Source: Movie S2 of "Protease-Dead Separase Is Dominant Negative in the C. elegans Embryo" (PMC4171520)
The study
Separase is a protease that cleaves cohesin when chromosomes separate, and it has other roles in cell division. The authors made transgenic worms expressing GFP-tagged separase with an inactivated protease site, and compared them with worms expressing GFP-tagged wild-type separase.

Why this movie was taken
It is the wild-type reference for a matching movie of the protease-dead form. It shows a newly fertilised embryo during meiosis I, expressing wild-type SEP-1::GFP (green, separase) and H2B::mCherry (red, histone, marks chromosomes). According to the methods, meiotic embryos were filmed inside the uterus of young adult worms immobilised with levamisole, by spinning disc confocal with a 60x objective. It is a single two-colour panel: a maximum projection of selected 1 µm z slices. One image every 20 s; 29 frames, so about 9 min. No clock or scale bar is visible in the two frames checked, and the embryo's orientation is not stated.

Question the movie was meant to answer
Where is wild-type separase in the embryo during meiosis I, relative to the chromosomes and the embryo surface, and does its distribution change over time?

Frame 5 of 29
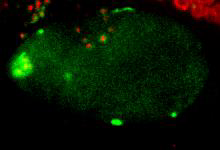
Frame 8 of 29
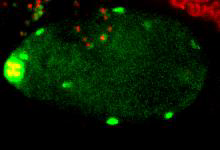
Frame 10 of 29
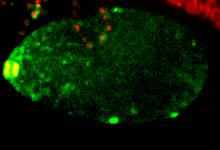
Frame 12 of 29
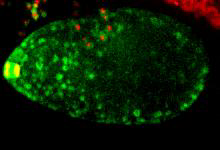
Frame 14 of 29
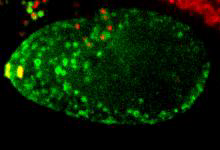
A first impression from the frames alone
Rod loss and granule loading sweep the embryo in about a minute, so anaphase I coexists with intact distant rods. In frame 9 separase haze appears only along the cortex flanking the spindle. In frame 10 the homologues are clearly parted and puncta fill the spindle half, yet the rods on both flanks farther away are still compact. In frame 11 those rods are gone and puncta line the opposite end. The switch is therefore not simultaneous across one cytoplasm. A worm embryo is roughly 50 µm long (established), so a front on the order of 1 µm/s is implied. That may be quick for simple spread of a protein from the spindle. Inference: a self-propagating cell-cycle-type signal, or graded APC/C and securin loss starting at the spindle. Incomplete slices could distort the apparent order.

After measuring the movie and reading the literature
Separase's switch looks nearly simultaneous across the egg
As the fertilised worm egg starts to separate its chromosomes, separase leaves storage rods for secretory granules almost everywhere within about one 20-second frame, and an apparent early start beside the spindle could not be secured in either of the two eggs measured.

In a newly fertilised worm egg, separase waits on the meiotic spindle and on rods under the cell surface. When chromosomes separate, it leaves the rods and coats secretory granules. The first reader saw that change sweep outward from the spindle in about a minute.

The decisive test went against the sweep. With spindle glow excluded, far granules load 2 to 4 s after near ones in both embryos, and every interval includes zero. In the main movie the perpendicular direction shows a larger lag, and along the bottom edge the order is reversed. The spindle is on the left in both movies, so mirror-image embryos could not be tested; nor could displaced spindles, faster imaging or tagged securin.

Much of the still-frame description does hold. In frame 9 only the spindle end is hazy. In frame 10 the homologues have parted, while three of four trackable distant rods remain bright and the near rod has faded; by frame 11 those three are gone. The farthest rod faded as early as the near one, although it had flickered before, and a second near structure brightened again in frame 11. One secure near rod before three far ones is no statistical support. Anaphase with intact rods is real in this one embryo, and expected: linear elements are reported to persist to mid-anaphase I, with granule loading about 30 s after onset.

A 1 µm/s front is disfavoured for the egg as a whole. Zones half-load within 2 to 6 s in each of two embryos, whereas an injected front was recovered as 30 s and 23 s. The top edge of the main movie alone is too noisy to exclude it, and a front of several µm/s cannot be excluded anywhere.

What favours a lead is modest: puncta appear first at the spindle end by eye in both embryos, and in the protease-dead one the lag excludes zero at two of three thresholds until glow is removed.

The best account is a nearly cell-wide switch. Loss of securin is a plausible cause from published work, but no cause was imaged here.

The source paper reports the move from filaments to granules; its Figure 1F shows puncta densest near the spindle without comment. The nearest paper, PMC10760073, gives the same switch and timing. Only a possible short lead would be new, and it is unproven. Imaging whole eggs every 2 s with displaced spindles would decide.

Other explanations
(1) A real short head start near the spindle, from a shallow activity gradient crossing a threshold (about 20%). For: visible order in 2 of 2 embryos; S1 perpendicular control near zero. Against: glow-free intervals include zero in 2 of 2; bottom edge of the main movie reversed; perpendicular lag equal or larger there. (2) Apparent order from spindle glow, denser granules near the spindle, or slice choice and acquisition order (about 10%, and it can coexist with the best explanation). For: lead shrinks when 8-13 µm is excluded; density about 18 against 9 per 100 µm². Against: traces normalised per zone. Both embryos have the spindle on the left, so a scan or field bias cannot be separated. (3) Self-propagating front at about 1 µm/s (about 3%). For: rod order. Against: whole-embryo lag too short, bottom edge reversed. A front of several µm/s is not excluded. (4) Diffusion from the spindle (about 2%). For: first haze beside the spindle. Against: crossing 30-40 µm should take about a minute or more (inference), longer than measured.

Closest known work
Nearest: PMC10760073 (opened, passages): separase leaves linear elements and reaches RAB-11 granules within 30 s after anaphase onset; securin drops at filaments first. Same switch and timing; no order across the egg in passages read. PMC13245919 (opened, passages): linear elements persist to mid-anaphase I and vanish just before granule loading, so anaphase with intact rods is known. PMC10569601 (opened, passages): kinetochore patches dissipate during anaphase A. PMC5636809 (opened, passages): starfish oocyte cdk1-cyclin B gradient guides a contraction wave at 42 µm/min; same idea, other animal and readout. Left as new: only a possible near-spindle lead, unproven here. Bembenek 2007 was not found by search and not read.

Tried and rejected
Spindle-centred lead as the main claim: dropped after a check (glow-free zones, perpendicular control, separate edges). Cortical kymograph on fixed ellipses: fit poor in S1, qualitative only. Ring texture without rod masking: baselines contaminated; the ring at 6-11 µm leads by about 1 frame but includes spindle glow. S1 rings spoiled by neighbouring cells. Low-threshold spots picked up noise. Earlier 25% onset lag 9-14 s in the main movie has intervals from about -42 to +24 s; in S1 8-10 s, excluding zero at 2 of 3 thresholds, with glow not excluded. Order of granule loss, slope -1.9 s/µm, p=0.04, opposite sign, likely membrane lines near the polar body. Not possible here: mirror-image embryos, displaced spindles, faster imaging, tagged securin.

